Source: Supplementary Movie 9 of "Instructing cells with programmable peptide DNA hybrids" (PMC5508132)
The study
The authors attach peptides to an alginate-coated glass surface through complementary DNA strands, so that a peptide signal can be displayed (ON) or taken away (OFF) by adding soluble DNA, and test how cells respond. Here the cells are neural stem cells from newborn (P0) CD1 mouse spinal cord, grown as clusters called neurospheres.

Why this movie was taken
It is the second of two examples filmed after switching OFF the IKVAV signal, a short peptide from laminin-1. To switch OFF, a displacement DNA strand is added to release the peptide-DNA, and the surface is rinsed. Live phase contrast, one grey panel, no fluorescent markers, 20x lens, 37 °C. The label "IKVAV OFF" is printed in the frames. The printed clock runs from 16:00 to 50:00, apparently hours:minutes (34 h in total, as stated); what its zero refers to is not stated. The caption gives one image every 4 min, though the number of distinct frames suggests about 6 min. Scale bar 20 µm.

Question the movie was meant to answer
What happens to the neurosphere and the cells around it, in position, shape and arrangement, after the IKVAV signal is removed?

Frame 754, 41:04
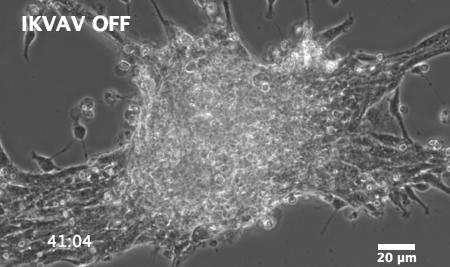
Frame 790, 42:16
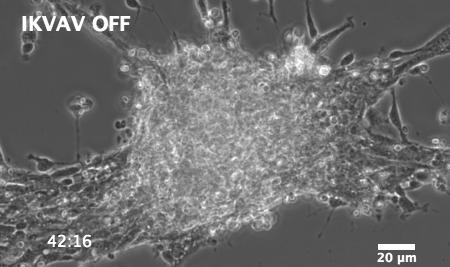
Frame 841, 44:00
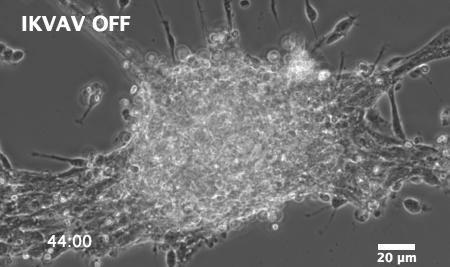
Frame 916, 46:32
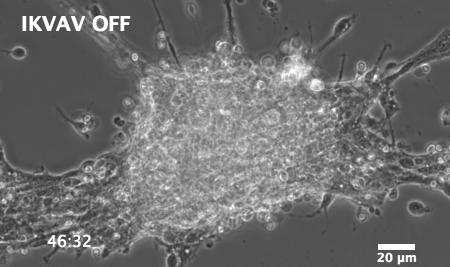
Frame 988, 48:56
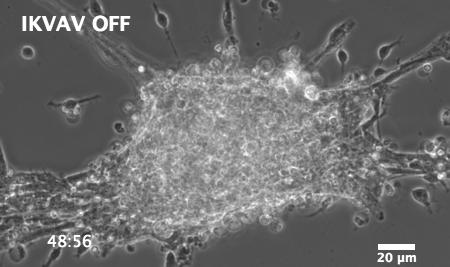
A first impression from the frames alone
One arm becomes a pale, fibrous band with few visible cell bodies. Seen: from about 41:04 this arm changes from cellular tissue into a pale, smooth, finely striated band reaching the core corner. The other arms stay dark, granular and full of cell bodies. It remains to 50:00. Inference: it may be a tissue bridge lifted off the glass and held taut out of focus, a bundle of long processes, or a strip of secreted matrix left as cells withdrew. The last option bears directly on what the cells grip once IKVAV is removed. The notes treat all arms as cellular cables.

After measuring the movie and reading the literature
Retreating cell arm peels off the glass
After the adhesive peptide is removed, one arm of a shrinking neural cell cluster turns pale, most likely because it comes off the glass, its outer part within about 8 minutes, and hangs as an out-of-focus bridge that still seems to contain cells.

No focal series, stain or laser cut exists for this movie, so height, content and tension are inferred. What is seen is this: after the IKVAV peptide is taken away, the spread neural tissue draws back to its core and stays tied to its surroundings by a few arms, and one of the four I measured becomes pale and striped.

The change is probably one of height, not composition. On the glass, cells look dark with crisp bright rims. The near-core stretch loses its sharp edges, with the gradient falling from 18.3 at frame 755 to 9.8 at 1021, and gains parallel edge fringes. Its loss of dark pixels is weaker evidence, because bright tissue lay there earlier. The focal plane stayed on the glass: a cell touching the band is sharp at frame 1021.

The strongest evidence is timing. The far stretch stays cellular to frame 811; by 815 (about 43:00 to 43:08) its contrast halves, 103 to 53, and its dark pixels vanish, while three other arms lose nothing. No cells are seen crawling off. Blurred cell-sized bulges remain in the band at frames 857-977. That speaks against a strip of secreted matrix, the first reader's most provocative option, and against a bare bundle of processes.

Some measurements pull the other way. The upper right arm softens slowly, and a top-middle area loses contrast over frames 799-829, by eye because a clump retracts from it. A frame-difference scan missed the step.

In Movie 8, 2 of 3 multicellular arms measured at the end are sharp at the tip and blurred inward, as strands rising to a tall core would be, though sharp there earlier; the third is not. Movie 10 is unclear. Two signal-present movies show none but have no isolated arms. That loss of the peptide causes the release is therefore untested.

The paper reports regrouping and persistent cell attachments. Fig. 4d(ii) prints this field with the pale band, uncommented; Supplementary Figs 14, 17 and 18 do not show a lifted arm. The nearest opened work is on keratinocyte sheets suspended over non-adherent gaps and sheets contracting once lifted. What remains new is the same kind of bridge in a neural stem cell outgrowth after a peptide is switched off. Its modest value is mechanistic: part of the regrouping may be peeling and contraction of joined tissue, not crawling.

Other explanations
1) Lifted bundle of long processes with almost no cell bodies: about 0.07. For: lengthwise streaks; thin strands in Movie 8 blur too. Against: cell-sized bulges at frames 857-977. A mixed strand of cells and processes fits the main reading.
2) Secreted matrix strip left on the glass: about 0.02. For: the paper's blot shows more laminin after IKVAV OFF. Against: it would lie in the focal plane; the band shows defocus fringes, moves sideways and contains bulges; the far stretch changes in about 8 min.
3) Flat layer on the glass, defocused by drift: about 0.02. For: some other areas lose contrast over the period. Against: three other arms and a touching cell stay sharp, and no arm but this one steps at 811-815.
4) Cell death or thinning in place: about 0.01. For: the paper reports lower survival after IKVAV OFF (Fig. 4f, Supplementary Fig. 18). Against: abruptness, fringes, no debris strip.

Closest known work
Nearest opened: PMC4309897 (passages): keratinocyte sheets become suspended over non-adherent gaps and contract; it cites earlier work on suspended epithelial bridges. Same: multicellular tissue under contraction spanning ground it does not grip. Differs: epithelium on a fixed pattern. Left as new: the same kind of bridge in a neural stem cell outgrowth after switching off a peptide, including a stepwise release of one arm.
PMC3203941 (opened, passages): keratinocyte sheets lifted by dispase contract and stay joined. Differs: enzyme, skin cells, whole sheet.
PMC5508132 (source, opened): retraction reported, same field printed, lift-off not described.
Not opened, openings seen in search only: PMC5040479 (liquid film dewetting), PMC10165398 (single-cell rounding on adhesion loss), PMC5478281 (axon tension and zippering).

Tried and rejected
Fixed polygon with absolute thresholds gave dark fraction 0 throughout for this arm and was uninformative; replaced by background-relative ROIs following the band. A frame-difference scan failed to single out the 811-815 step; its largest jumps, at frames 603-775, are ordinary motion. Global focus drift was tested on other arms and rejected, although the top-middle box loses contrast gradually. Literature searches on neurosphere cables and tissue dewetting gave no closer match.

